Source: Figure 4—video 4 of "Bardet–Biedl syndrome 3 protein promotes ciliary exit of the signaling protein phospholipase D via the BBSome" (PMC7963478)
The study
The authors use the green alga Chlamydomonas reinhardtii to ask how BBS3 (ARL6), the BBSome (a complex of Bardet–Biedl syndrome proteins) and the signaling protein phospholipase D behave in cilia. Intraflagellar transport (IFT) is the motor-driven traffic of protein trains along the cilium, from base to tip and back.

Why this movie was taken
It is one of a set comparing normal BBS3 with the A73L mutant, which is made to stay in the GTP-bound state. The cells are BBS3Res-A73L: endogenous BBS3 is knocked down by miRNA, and BBS3 A73L tagged with GFP is expressed instead. The companion movie shows wild-type BBS3::GFP in the same knockdown background. Single panel, greyscale; the signal is GFP fluorescence, imaged by TIRF (which lights only a thin layer next to the coverslip) with a 100× objective. About 15 frames per second, played in real time; the file repeats frames (about 91 distinct of 545). No printed clock or scale bar.

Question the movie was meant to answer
Where is the tagged BBS3 A73L along the cilia, and does it move, and if so how?

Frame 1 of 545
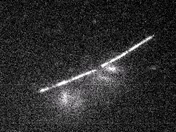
The two cilia of a single Chlamydomonas cell lie against the coverslip, pointing away from each other, with their bases near the central gap and their tips at the outer ends. Each cilium is a microtubule axoneme wrapped in membrane. Kinesin-2 carries IFT trains to the tip and dynein carries them back, and the BBSome rides these trains as an adaptor that helps remove membrane proteins such as phospholipase D. In other work, GTP-bound BBS3/ARL6 binds membrane and recruits the BBSome, while the GDP form tends to let go. The A73L mutant holds BBS3 in the GTP state, and with endogenous BBS3 knocked down, the movie asks where this form sits and whether it travels on IFT, diffuses or stays put.

At the start, BBS3 A73L has already entered both cilia and fills nearly their whole length, with brighter stretches and a few weak spots but no obvious pile-up at either tip. Such dense loading would suit a membrane-associated pool, though one frame cannot separate that from crowded trains. The gap probably marks where the bases lift out of the TIRF layer toward the cell body, whose diffuse patches could be cytoplasmic GFP, chloroplast autofluorescence or both.

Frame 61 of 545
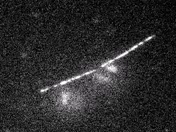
BBS3 A73L mostly keeps its places in both cilia while its total signal begins to fall. Over about 0.7 s, if the repeated frames are discounted, the nearly continuous signal resolves into segments and puncta because weak spots deepen. In the cilium on the side of the larger cell-body patch, the weak zone between the tip segment and the bright outer patch was already present at the start, and it fades further, so a faint punctum stands out within it. The other cilium changes more: its outer half becomes gently beaded, and a dip short of its tip deepens and stays in place.

This suits BBS3 that is bound, or spread unevenly, and losing fluorescence. It does not require new assemblies to form or BBSomes to be riding crowded IFT trains. Bleaching is the simplest cause of the overall loss, roughly a tenth, and the brightest stretches are clipped in the display, so gaps become easier to see as the signal drops. A smooth membrane pool therefore remains possible beneath the brighter sites.

The outer patch holds its position, as expected for retained protein or for a stretch of cilium lying closer to the coverslip. No single punctum can be followed far enough to give a direction or speed, and neither tip accumulates protein.

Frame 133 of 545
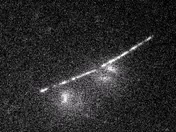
BBS3 A73L keeps its pattern while the shaft fades around its brighter sites. In the cilium beside the larger cell-body patch, the tip segment stays about as bright as at the start over roughly 0.8 s. The stretch behind it dims to little more than a faint punctum, so the tip becomes isolated by loss of its neighbour and not by gathering new protein. A retained tip pool is still interesting, because in other work on *Chlamydomonas* IFT trains split and remix at the tip before returning (PMC5662288), and BBS3 could be held there with BBSomes.

The outer patch stays in place and loses roughly a quarter of its signal. A mid-shaft punctum nearer the base also stays put over the last 0.4 s, when a train at about 2 µm/s outbound or 3 µm/s inbound (PMC5703605) would cover about 0.8–1.2 µm. Trains rarely pause before the tip (PMC5662288), so local binding is a better guess than a stalled train.

In the other cilium, a dip in mid-shaft deepens and stays, and the outermost end dims. These changes are not the moving gaps expected from passing trains. Bleaching contributes, but it does not explain by itself why neighbouring sites fade at different rates. No direction or speed can be assigned.

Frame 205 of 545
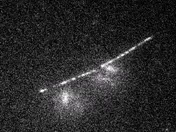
BBS3 A73L now drops out locally from one stretch of the cilium beside the larger cell-body patch, while its neighbours hold. The mid-shaft punctum keeps its place and brightness throughout the interval of about 0.8 s, which strengthens the case that BBS3 is held there, perhaps by BBSomes on the axoneme or membrane. The outer patch flickers but ends near its earlier brightness.

Just basal to the punctum, a stretch of roughly 1–2 µm loses about half its signal within about 0.2–0.3 s. Its base-side part then recovers, and the edge of the recovery moves tipward by about 1 µm in 0.2–0.35 s. The part touching the punctum never fully refills. The recovery could be anterograde cargo arriving near IFT speed. Nothing continues past the punctum, however, and a brief local lift from the coverslip or binding of diffusing BBS3 would look similar, so no train is established. The lasting loss beside an unchanged punctum is hard to explain by uniform bleaching.

The tip segment keeps its brightness but loses its base-side tail, ending shorter and separated from the shaft by a weak zone. The other cilium becomes more beaded, with the beads largely at established positions, and shows no equally isolated tip pool.

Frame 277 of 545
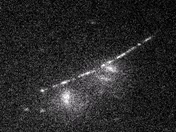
BBS3 A73L briefly gains signal in the middle of the other cilium, the clearest local increase so far. Over about 0.3 s a short stretch brightens by up to about half, and its tipward edge then advances by roughly 0.9 µm in about 0.27 s, or about 3 µm/s for a cilium of typical length. The excess thins out and is gone by about 0.7 s after it began. This could be a group of BBS3 molecules carried tipward on IFT, or diffusing and binding briefly. It cannot be followed to the tip, and a moving contact of the cilium with the coverslip could also brighten one stretch. A discrete punctum farther out in the same cilium stays in place for about 0.4 s.

In the cilium beside the larger cell-body patch, the mid-shaft punctum holds its position but drops in steps, losing more than half its brightness by the current frame. No equally bright particle appears beside it, so loss of some molecules by bleaching or release fits better than transport of the whole assembly. One low frame cannot show that the site is empty.

The outer patch persists. The tip dims once for a single exposure together with parts of the outer shaft, then recovers at the same spot, as expected if that end flexes briefly in the TIRF layer. The tip pool becomes more compact but is retained.

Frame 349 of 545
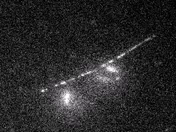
BBS3 A73L stays at established sites along the axoneme while those sites lose signal. In the cilium beside the larger cell-body patch, the mid-shaft punctum recovers from its low point within about 0.2 s and then stays at the same position for the rest of the interval, at a little over half its earlier brightness. A partial, lasting loss at a fixed place suggests that some molecules bleached or left while others remained bound. The site blends into a short segment by the end, and the outer patch holds its position throughout. BBS3 or BBS3–BBSome assemblies held on the axoneme or membrane would do this. Stalled trains are less likely, because trains rarely pause along the shaft in other work (PMC5662288).

The tip pool drops by about a third midway through the interval and stays at the lower level, with a small satellite on its base side at the end. The drop could be bleaching or departure of BBSomes, and no path shows which.

In the other cilium, the outer punctum fades, returns at nearly the same position and is weak again at the end. Repeated binding at one site or flicker explains this more simply than a series of trains, and no single particle gives a reliable speed.

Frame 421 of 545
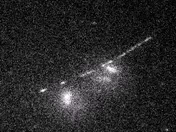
BBS3 A73L shows holding, with no directed travel that can be followed, in the cilium beside the larger cell-body patch. Over about 0.8 s the outer patch and tip pool keep their places, while a faint punctum between them is lost early. Soon after the start, several sites basal to the patch dim together for one or two exposures and then return at the same positions, as expected if that stretch briefly lifts from the coverslip. They then hold as separate puncta for about 0.5 s, when an IFT train should cover about 1–1.5 µm. Their places match weaker beads seen earlier, so the beading reflects sites along the axoneme or membrane more than a row of moving trains.

By the current frame those puncta have vanished together, within about 0.07 s, leaving a gap of roughly 2 µm. IFT is far too slow to clear that length so quickly. Another local lift is the most likely cause, although near-simultaneous release cannot be excluded. The retained patch and tip argue against uniform bleaching.

The other cilium keeps a bright basal stretch, while its outer shaft becomes finer and dimmer. A bead in its inner half drops and recovers only partly, again at a fixed position.

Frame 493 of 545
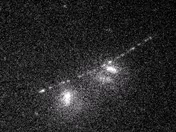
BBS3 A73L returns to earlier sites in the cilium beside the larger cell-body patch, but not to all of them. The outer patch falls to about 40% of its starting brightness within about 0.3 s, then recovers partly as a small punctum at its old position, beside a second punctum where a bead had stood before the gap opened. The pair holds for about 0.45 s, in which IFT should cover roughly 0.9–1.4 µm, so these are probably BBS3 or BBS3–BBSomes held on the axoneme or membrane. Farther toward the base, the mid-shaft site stays nearly dark. Return at the same place fits the shaft coming back into the TIRF layer, while the site that does not return has probably bleached or released its BBS3.

The tip pool persists. Late on, a faint punctum separates from its base side and lies perhaps 0.5 µm farther toward the base after about 0.13 s. That would suit BBSomes leaving on retrograde IFT, but a dim punctum in two or three exposures cannot establish a run.

The other cilium becomes dimmer and more finely beaded, with bleaching probably contributing, and still shows no comparable tip pool.

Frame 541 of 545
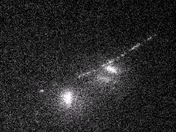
BBS3 A73L ends the movie with the outer half of the cilium beside the larger cell-body patch nearly dark between a dimmer tip pool and a faint basal segment. The outer-patch punctum keeps its old position and brightness for about 0.45 s, long enough for IFT to cover roughly 0.9–1.4 µm, and then vanishes in about 0.07 s. Release, bleaching or a lift out of the TIRF layer could each explain that. Because it happens in the last exposure, it may be only a flicker.

The separated punctum I read as possible retrograde departure cannot be followed: it is gone at once, and a tail from the tip later covers its site, then disappears. That weakens the departure idea and fits local flicker or binding at that site equally well.

In the other cilium, a bright outer stretch stays near one place while finer beading changes around it. Overall, BBS3 A73L enters cilia, reaches the tip and leaves a pattern that stays in place for seconds while it dims. Local holding, or a pool seen through uneven contact with the coverslip, explains this better than steady IFT, and this view establishes no directed run.

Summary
BBS3 is a small GTPase that, in other work, binds membrane and recruits BBSomes in its GTP form (PMC7018513). BBSomes ride IFT trains and help remove membrane proteins such as phospholipase D (PMC7595284). This movie covers about 6 s at 15 distinct frames per second. At 0 s, BBS3 A73L fills both cilia almost from base to tip. The signal then falls to about a quarter of its start in the cilium beside the larger cell-body patch and to about a third in the other. The pattern mostly stays in place as it dims. In the first cilium a tip pool is left behind as the shaft next to it fades: it keeps about half its signal. A mid-shaft site and an outer patch lose signal in steps at fixed positions, some dips being reversible. At about 4.7 s a stretch of roughly 2 µm goes dark within one exposure, too fast for IFT, and only partly returns. By 6 s a tip remnant and a faint basal segment remain. The other cilium thins into beads but stays lit along most of its length. Its main increase is a short mid-shaft brightening that shifts about 0.9 µm tipward at about 2.7 s and fades. Bleaching probably causes much of the loss.

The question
The movie answers partly. Location is clear: BBS3 A73L enters both cilia and occupies their whole length (frame 1), so the GTP-locked form reaches the tip. Movement is much less evident than the flicker suggests. The pattern remains similar over about 4 s, and no convincing run at IFT speed appears. BBS5, a BBSome subunit, shows many straight tracks in another movie of the same study. A run carrying about a third of the starting local brightness should have been visible here; fainter ones could be missed. The tipward refill (near frame 205), the tipward brightening (frames 223–259), a faint tipward streak toward the outer patch (frames 25–115) and the possible tip departure (near frame 493) remain unconfirmed candidates. Wild-type BBS3::GFP in the same background also shows fixed sites, fading of about 80% and no clear runs, so these two movies reveal no transport defect of A73L. BBS3 A73L::YFP in wild-type cells looks smoother, with less persistent sites and little fading. A membrane pool that diffuses, partly held at sites or seen through uneven contact with the coverslip, would fit. Diffusion itself is not shown, and occasional IFT riding is not excluded.

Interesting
1. BBS3 A73L stays at or returns to the same shaft sites for seconds, and neighbouring sites fade at different times. BBSomes or membrane may hold it there. Confidence is low to moderate, because a flexing cilium, uneven adhesion and bleaching of a few molecules could mimic this. Two-colour TIRF with a BBSome subunit and a membrane marker would test it.

2. Only one cilium keeps an isolated tip pool, and it fades more slowly than the shaft. It could reflect BBSome recruitment at the tip, closer contact with the coverslip or a difference between the two cilia; early clipping of the brightest points also hides some loss. The pool is clear, but its cause is uncertain in one cell. Comparing many cells with known *cis* and *trans* cilia, and BBSome-deficient cells, would help.

3. Ciliary signal falls without visible refilling from the base, while the larger cell-body patch brightens by about a quarter. Entry may be slow relative to bleaching. A patch that brightens while GFP fades could be chloroplast autofluorescence, or a body settling closer to the coverslip, and it might belong to a neighbouring cell. Confidence is low to moderate. Background brightness is steady, so display rescaling is unlikely. Whole-cilium and half-cilium photobleaching recovery would separate entry from movement within the cilium, and cells without GFP would identify the patch.

